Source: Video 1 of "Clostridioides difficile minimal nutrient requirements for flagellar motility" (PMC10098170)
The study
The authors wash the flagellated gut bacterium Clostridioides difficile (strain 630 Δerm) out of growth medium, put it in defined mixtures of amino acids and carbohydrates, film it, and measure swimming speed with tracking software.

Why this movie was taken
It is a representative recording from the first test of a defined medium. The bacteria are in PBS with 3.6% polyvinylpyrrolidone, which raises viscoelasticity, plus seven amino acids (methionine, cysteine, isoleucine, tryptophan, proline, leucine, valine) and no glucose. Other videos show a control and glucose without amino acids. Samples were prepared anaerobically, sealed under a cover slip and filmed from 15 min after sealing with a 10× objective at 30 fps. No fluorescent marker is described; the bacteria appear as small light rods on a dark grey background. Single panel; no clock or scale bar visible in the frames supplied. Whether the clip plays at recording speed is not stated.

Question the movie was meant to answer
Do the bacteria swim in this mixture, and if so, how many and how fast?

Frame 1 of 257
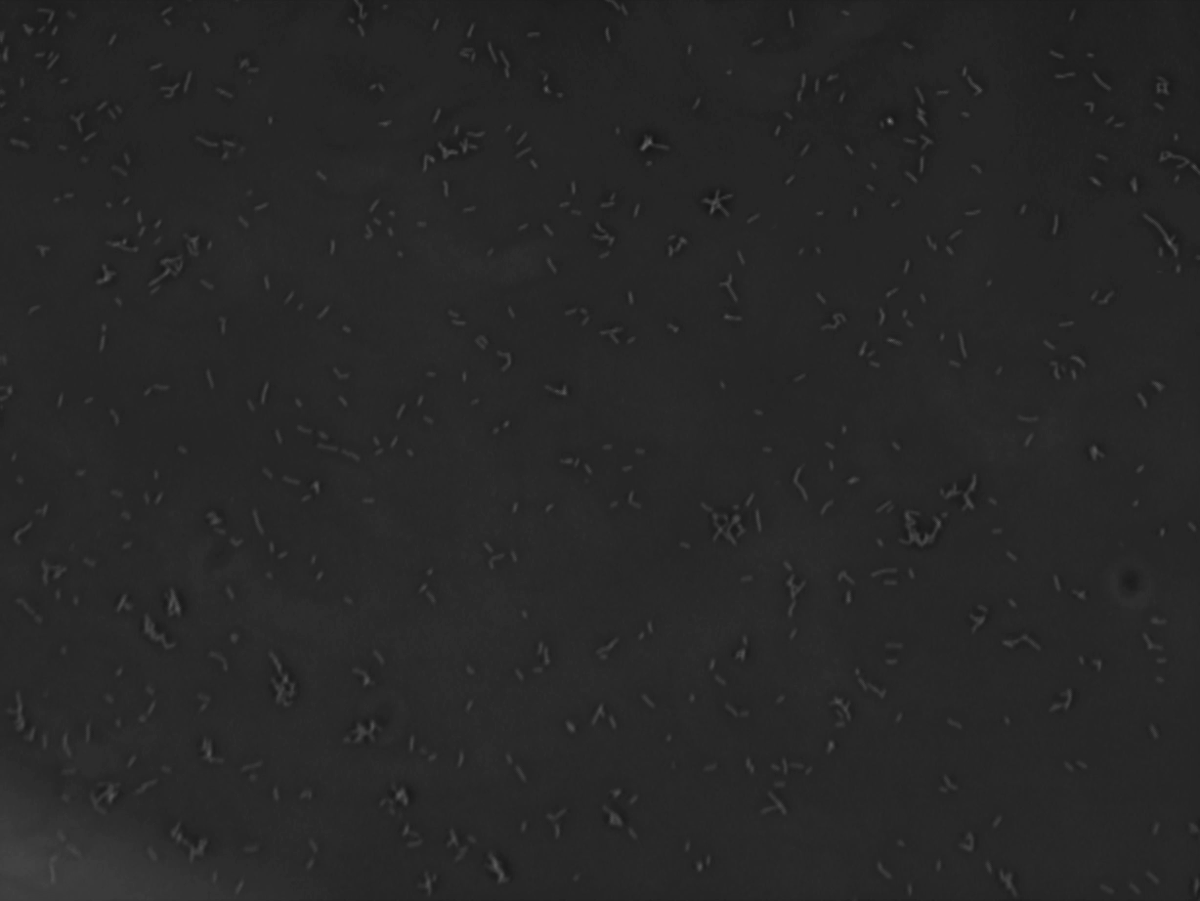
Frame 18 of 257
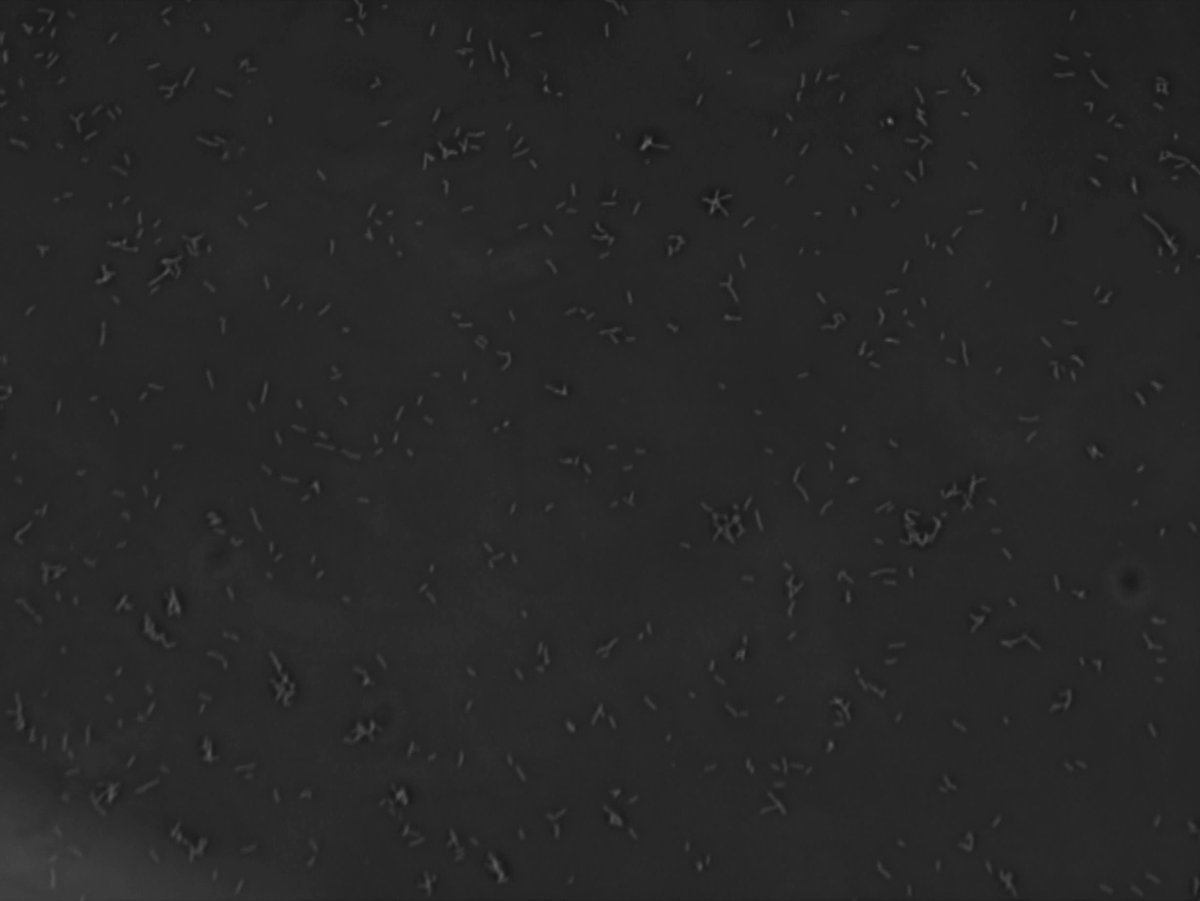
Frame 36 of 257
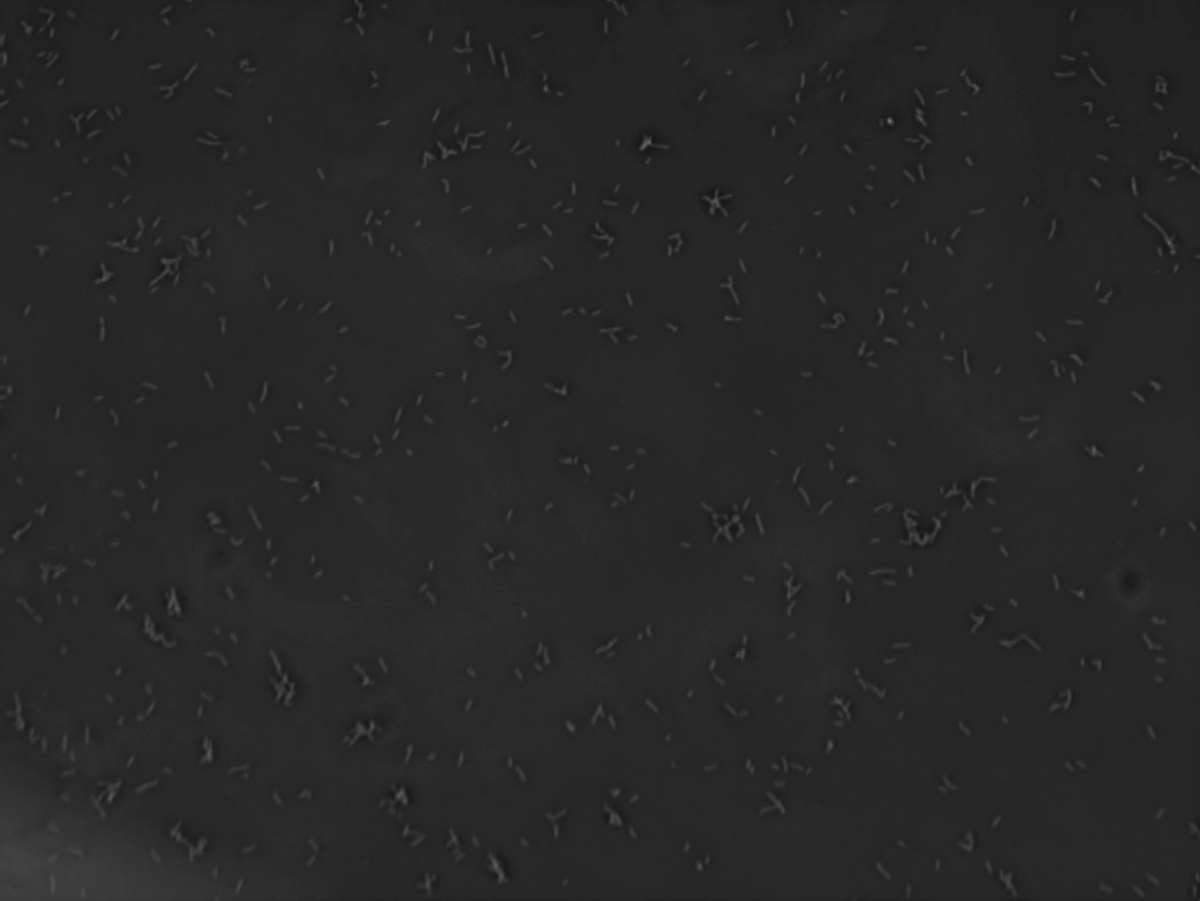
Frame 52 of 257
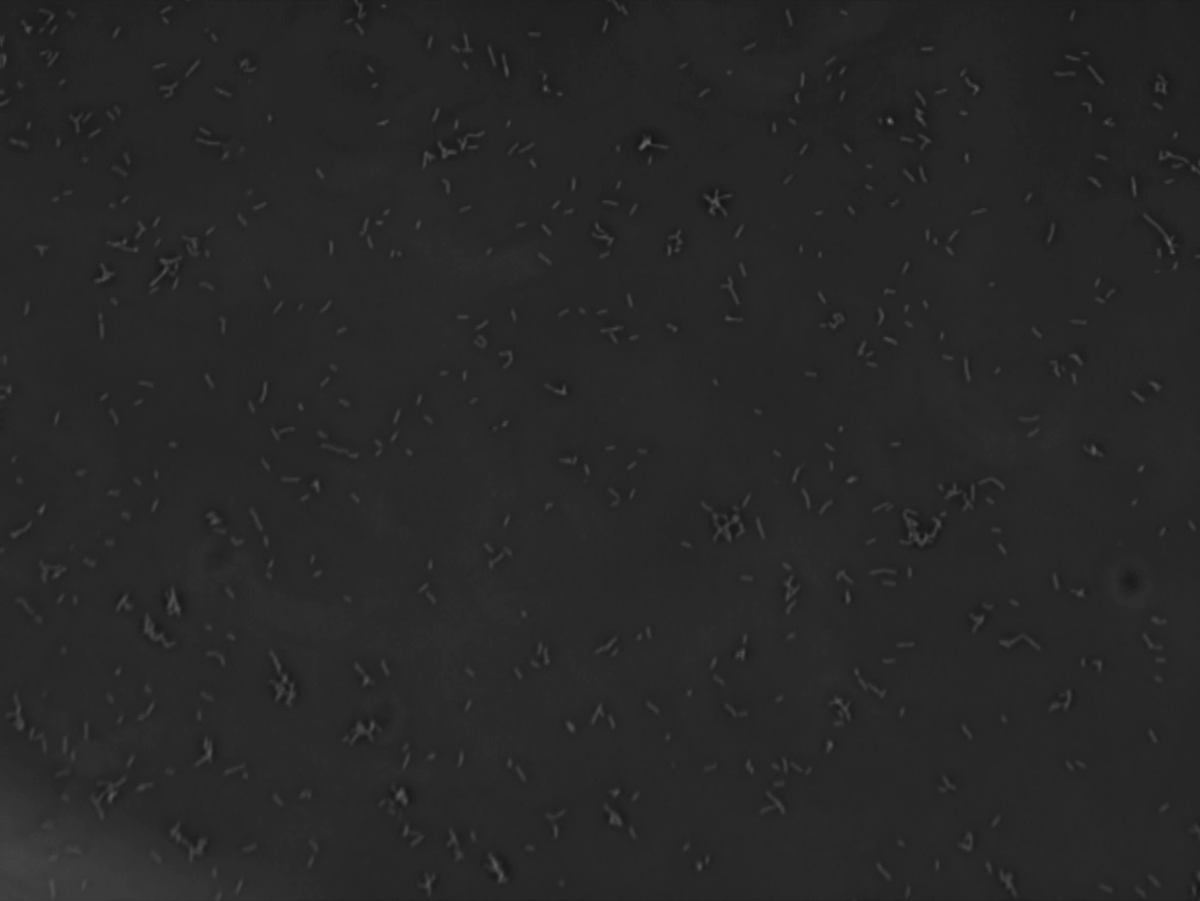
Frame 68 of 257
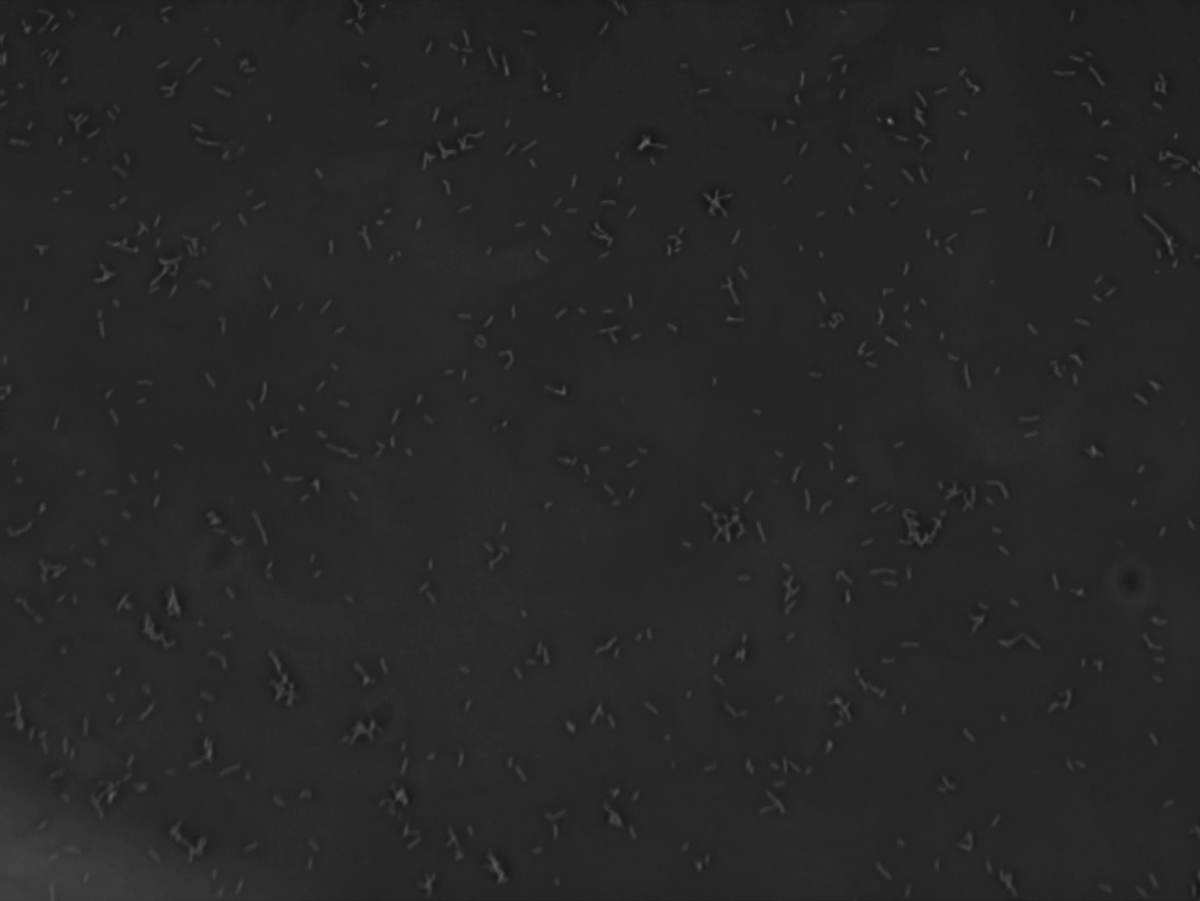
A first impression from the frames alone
Steady swimmers and idle cells coexist, as if motility were all-or-none per cell. Seen: a minority of singles travel throughout while neighbours of similar length in the same fluid barely move, with no clear recruitment or drop-out. The notes' tracking gives about 9% ending more than two body lengths from their start, and an unchanged median swimmer speed. Inference: the mixture may hold only some cells above an energy threshold for motor rotation, rather than slowing all cells equally. Established: flagellar phase variation occurs in C. difficile, but whether it operates in this strain must be checked. If the companion recording with most rods moving used the same culture, a fixed flagella-off state cannot explain most idle cells here.

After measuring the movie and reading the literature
Idle cells beside graded, slowed swimmers
In one film of gut bacteria given amino acids but no sugar, 114 of 299 single cells only jiggled in place while the rest swam at widely spread and mostly much reduced speeds, so swimming there was not simply on at full speed or off.

The cause of this pattern is untested: nothing in the paper or movies measures membrane potential, flagella, or the same cells after adding glucose, and there is one movie per condition.

What is seen is that bacteria in amino acids without glucose differ strikingly from neighbour to neighbour, yet do not divide into "off" and "fully on". I tracked single rods in three movies with one pipeline. In this movie 114 of 299 are idle. The slowest wander thermally, ignoring the rod axis; the rest are propelled, increasingly straight and aligned with the body as speed rises. A cell's early speed predicts its later speed (rho 0.91): of 239 long tracks none fell from moving to idle and two rose. So the first reader is right about coexistence and rare recruitment or drop-out. The ~9% travelling two lengths also reproduces (24 of 239), but misses shuttling cells.

The proposed reading fails at its centre. If some cells passed an energy threshold and then swam normally, movers should resemble the control. There 572 of 752 cells reach 12 pixels per 30 frames; here 9 of 299 do. Idle cells plus normal swimmers fit far worse (AIC 2444) than idle cells plus a broad range of slow speeds (about 1944), and rescaling the control does not rescue it.

Whether the idle cells are a separate class is less certain. For it: the fit improves in three model families, and 100 simulations without an idle class never gained more than 7.2 AIC against 23.3 observed. Against it: speeds on a linear axis are compatible with one peak (p=0.57), cells at 0.7-1.2 pixels are not purely thermal, the noise floor is borrowed from the glucose movie, and Figure 1B shows no separate idle cluster in this medium.

The control has 18 of 752 idle and glucose alone 409 of 487. A fixed flagella-off state then explains few idle cells, if cultures match, which is not stated. Gluing looks unlikely but is not excluded. Unequal residual fuel, giving unequal ion motive force, is my preferred cause, by inference.

The paper already plots one dot per bacterium in Figure 1B: a broad slow cloud without a full-speed cluster; its text gives only medians. Figures 2-5 omit this condition. The same strain was earlier reported with up to 75% non-motile cells beside jittering ones. What is left is a counted idle fraction and its persistence: a modest refinement, scored low.

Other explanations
1. Strict all-or-none at normal speed: about 3%. For: coexistence and rare switching. Against: only 2 of 299 cells reach >=16 (control 445 of 752), and poor fits.

2. One continuous speed distribution over a thermal floor, no separate idle class: about 20%. For: linear unimodality, continuous dots in Fig 1B, smooth rise of alignment with speed, some cells at 0.7-1.2 px not purely thermal. Against: AIC in three families and the simulation. The noise floor comes from another movie, so this stays open.

Causes of the idle cells:
3. Fixed flagella-off state by phase variation: about 5%. For: the switch exists in C. difficile. Against: 18 of 752 idle in control, but the same culture is not stated. PMC6018351 on the 630 ribotype was not available.

4. Flagella lost in washing: about 10%. For: repeated centrifugation. Against: control cells move, but an equal wash is assumed. No stain.

5. Glued to glass: about 5% for most idle cells. For: clumps are present. Against: exponent 1.0, and the same apparent D as slow cells of the glucose movie (0.0645 and 0.0656). Tracking error contributes to both, so not decisive.

6. Intermittent full-speed swimming averaging to slow: unlikely. 2-6% of cells with medians of 2-7 px exceed 14 px/s at their 95th percentile; but 24% of 7-12 px cells do, so the fastest do burst.

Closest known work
PMC10098170 (source, opened): nearest; per-cell speeds plotted in Fig 1B, unremarked. What is left as new: a counted idle fraction, its persistence within cells, and the test against all-or-none.

PMC8333305 (opened, passages): same strain; up to 75% completely non-motile beside 'jitter' swimmers in BHIS without PVP; all immotile in PVP with plain PBS. Same: coexistence. Differs: polymer varied, not fuel at fixed polymer.

PMC8406135 (opened, passages): E. coli with protonophore shows two distinct motor speeds, graded without efflux. Differs: drug and species.

PMC9973297 (opened, passages): about 1 in 3 E. coli swim at near-normal speed after antibiotics; here movers are slow.

PMC7446863 (opened, passages): flagellar phase variation.

PMC6018351: not available.

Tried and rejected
First tracker gave no output and was replaced. Local flow: neighbour direction correlation 0.117 against a shuffled SD of 0.056 in 7AA, about two SD, so a small flow is possible; it was subtracted locally. Position and length effects on speed are weak but significant (length rho 0.19; x -0.14; y -0.18). Pixel size (about 0.69 um) is inferred only by matching the control mode to Fig 1B, so speeds stay in pixels. Control tracks fragment more, so track-time fractions are given beside counts. Even the control's switch count was low, so persistence is not special to 7AA.

